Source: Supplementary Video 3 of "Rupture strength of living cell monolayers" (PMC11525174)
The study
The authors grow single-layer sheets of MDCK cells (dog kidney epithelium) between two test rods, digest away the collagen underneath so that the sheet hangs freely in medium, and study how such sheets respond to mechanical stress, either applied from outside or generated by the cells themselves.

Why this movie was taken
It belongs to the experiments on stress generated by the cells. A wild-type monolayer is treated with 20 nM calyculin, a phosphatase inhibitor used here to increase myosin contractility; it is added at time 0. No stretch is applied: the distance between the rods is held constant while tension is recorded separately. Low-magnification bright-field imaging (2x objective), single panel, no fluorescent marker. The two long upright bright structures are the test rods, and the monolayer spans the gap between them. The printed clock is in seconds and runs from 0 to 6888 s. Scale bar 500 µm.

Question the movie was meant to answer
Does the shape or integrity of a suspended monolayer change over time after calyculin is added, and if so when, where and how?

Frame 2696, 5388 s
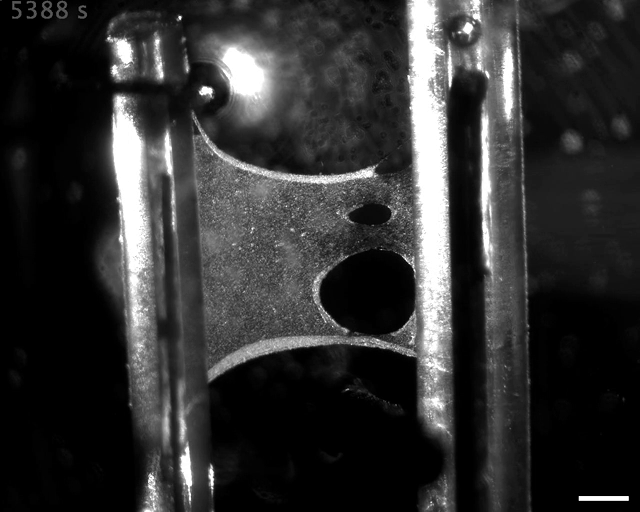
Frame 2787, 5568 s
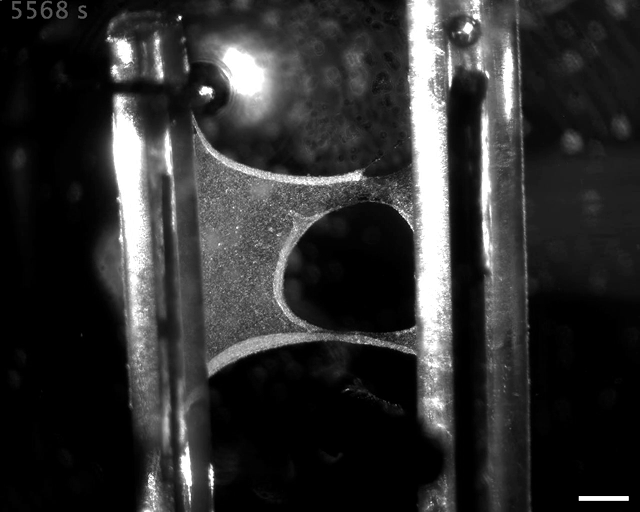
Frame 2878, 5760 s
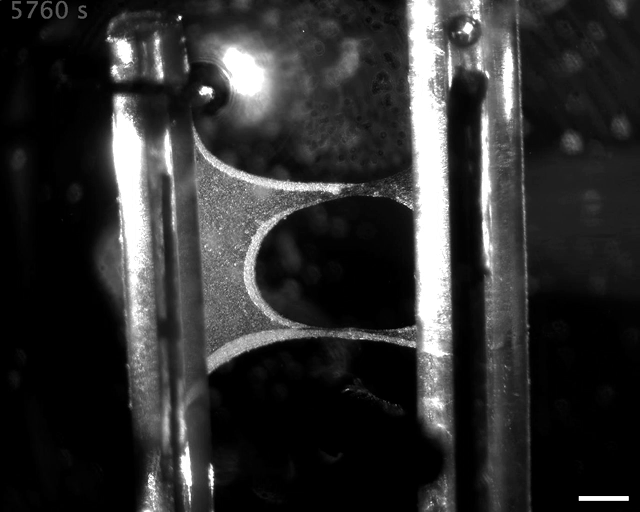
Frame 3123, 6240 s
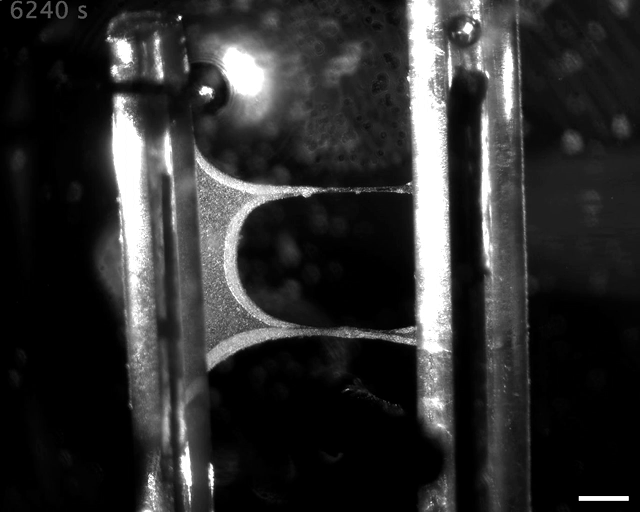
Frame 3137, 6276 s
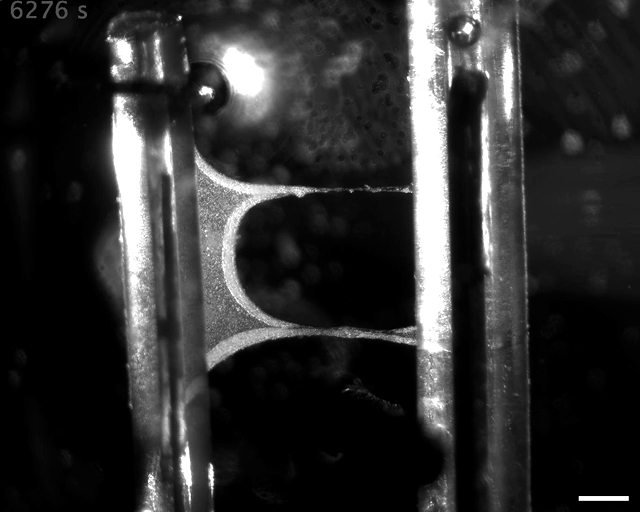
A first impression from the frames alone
The left sheet shortens by roughly three quarters without visible wrinkling. Seen in frames: at about 5316 s some 1.4 mm of tissue lies between the left rod and the left tip of the main hole. By 6240 s the same span is roughly 0.3 mm (estimated by eye from the contact sheets), of which a bright rim takes about 0.1 mm. No folds or ripples show in the flat part, which looks brighter and finer. Established knowledge: suspended MDCK sheets can take up only a limited shortening, reported at around one third, before buckling. Inference: calyculin-treated cells may have a much shorter rest length and become tall and narrow, staying taut as they shorten. Alternatively, tissue rolls into the rim or is drawn onto the left rod. The notes describe rim retreat but do not ask where so much tissue goes.

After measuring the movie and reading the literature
Torn cell sheet shrinks, but partly hides
In one drug-tensed sheet of kidney cells that tore near one rod, the visible remnant shortened by three quarters, but about a third of that tissue slid out of sight at the other rod and about two fifths was gathered into the thick torn edge, so the part left flat shortened by only about 40%.

The three tests that would settle the cause cannot be run on these movies: side views of cell height, a view behind the rod, and an untreated, unstretched sheet cut near a rod. What follows is one sheet, one movie.

The observation is real. At mid-height the span from the left rod to the hole tip falls from about 1.5 mm at 5316 s to 0.38 mm at 6240 s, a loss of three quarters; 0.16 mm of what remains is bright rim. The rods do not move. No fold is visible in the flat part, though folded flaps are easy to see in two sheets torn after stretching.

Where did the tissue go? Following texture from 5196 s in five rows, 31-41% of the span passes out of sight at the left rod, at least 39-43% joins the rim, and 17-29% stays flat, its spacing falling to 0.55-0.64. A separate local fit at 5760 s gives 0.61 along the rod-to-rod axis, 1.06 across and 0.64 in area. The flat part brightens 1.6-fold, which fits thickening but does not measure it.

The key correction is at the rod. Through its see-through strip the lower tissue rim continues and moves upward, and Methods say cells cover part of the cylinders. Had the sheet been clamped at the visible edge, the flat part would have shrunk to 0.23-0.31.

Some measurements limit this. On a synthetic sliding sheet the tracker read about 0.08 px per frame too fast, worth at most 7-8 of the estimated 33-39 px that passed the rod edge. Motion in the last pixels beside the rod is extrapolated. The local fit drops to 0.53 and then 0.41 at late times; frozen points exaggerate that, but somewhat more than 40% late shortening is not excluded.

Lack of wrinkling is not surprising if the sheet shortens while still pulling. The paper's tension trace for this monolayer stays positive until about 6900 s, though it records the whole sheet, ligaments included, not local stress. A compressive buckling limit is then the wrong yardstick (inference).

With blebbistatin before calyculin, one sheet showed no rupture or retraction by eye to 5990 s. Whether the flat shortening is passive release or a drug-shortened rest length is untested.

The paper draws and shows the retraction and plots sheet width, but I found no shortening measure. Contractile hole opening and recoil are known in muscle-cell sheets. This is recoil of a known kind, with a useful caution about the rod edge.

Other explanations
1) All shortening in-plane with the sheet clamped at the visible rod edge (not ruled out by a single direct view). For: flat part does shorten; late affine values 0.53-0.41. Against: streaks leave view at the rod edge; 38-45 px leftward motion at x=224, only 21 px from the edge; clamping would need spacing 0.23-0.31 in the flat part, below even the biased late fit. 8%. 
2) Flat spacing constant, all lost to rim and rod (the stated refutation). Against: spacing about 0.6, area 0.64. 3%. 
3) Optical or rod-motion artefact. Against: rods fixed, median correlation 0.81. 2%. 
Remaining doubt is in the sizes of the three parts. 
Within the budget, untested: tissue hidden at the rod is an overhanging free sheet contracting, or tissue sliding or detaching on the cylinder (about 50/50). Also untested: active calyculin shortening versus passive release of built-up tension. Quick jumps at coalescence favour some elastic recoil; the slow tail 5640-6240 s fits viscous or active shortening.

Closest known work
PMC11525174 (opened): same movie; reports hole growth and full rupture and shows retraction; does not measure or split the shortening. PMC10008632 (opened around keywords): contractility opens a hole in a smooth-muscle sheet, which recoils and retracts, modelled as brittle fracture and dewetting; same kind of event, differs in being on a substrate, in muscle cells, with no rod. What is left as new: only the three-way split and the about 40% flat shortening in one suspended epithelial sheet. PMC7616085 and PMC6018151: abstracts only. Recalled leads neither found nor tested: about 35% compression before buckling, and curling of free suspended edges.

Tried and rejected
Dense optical flow: biased to zero at the rod and captured by the rim edge. Columns at x=212: overestimated sliding in the synthetic test; split redone without them, similar result. Affine fit after 5760 s (0.53, 0.41): contaminated by frozen points, reported as a limit. Clamped-rod model and rod motion not supported. Band contrast: no positive control. Tracking behind the rod strip not done. Video 5 judged by eye only. Searches for the recalled buckling and curling papers did not return them.

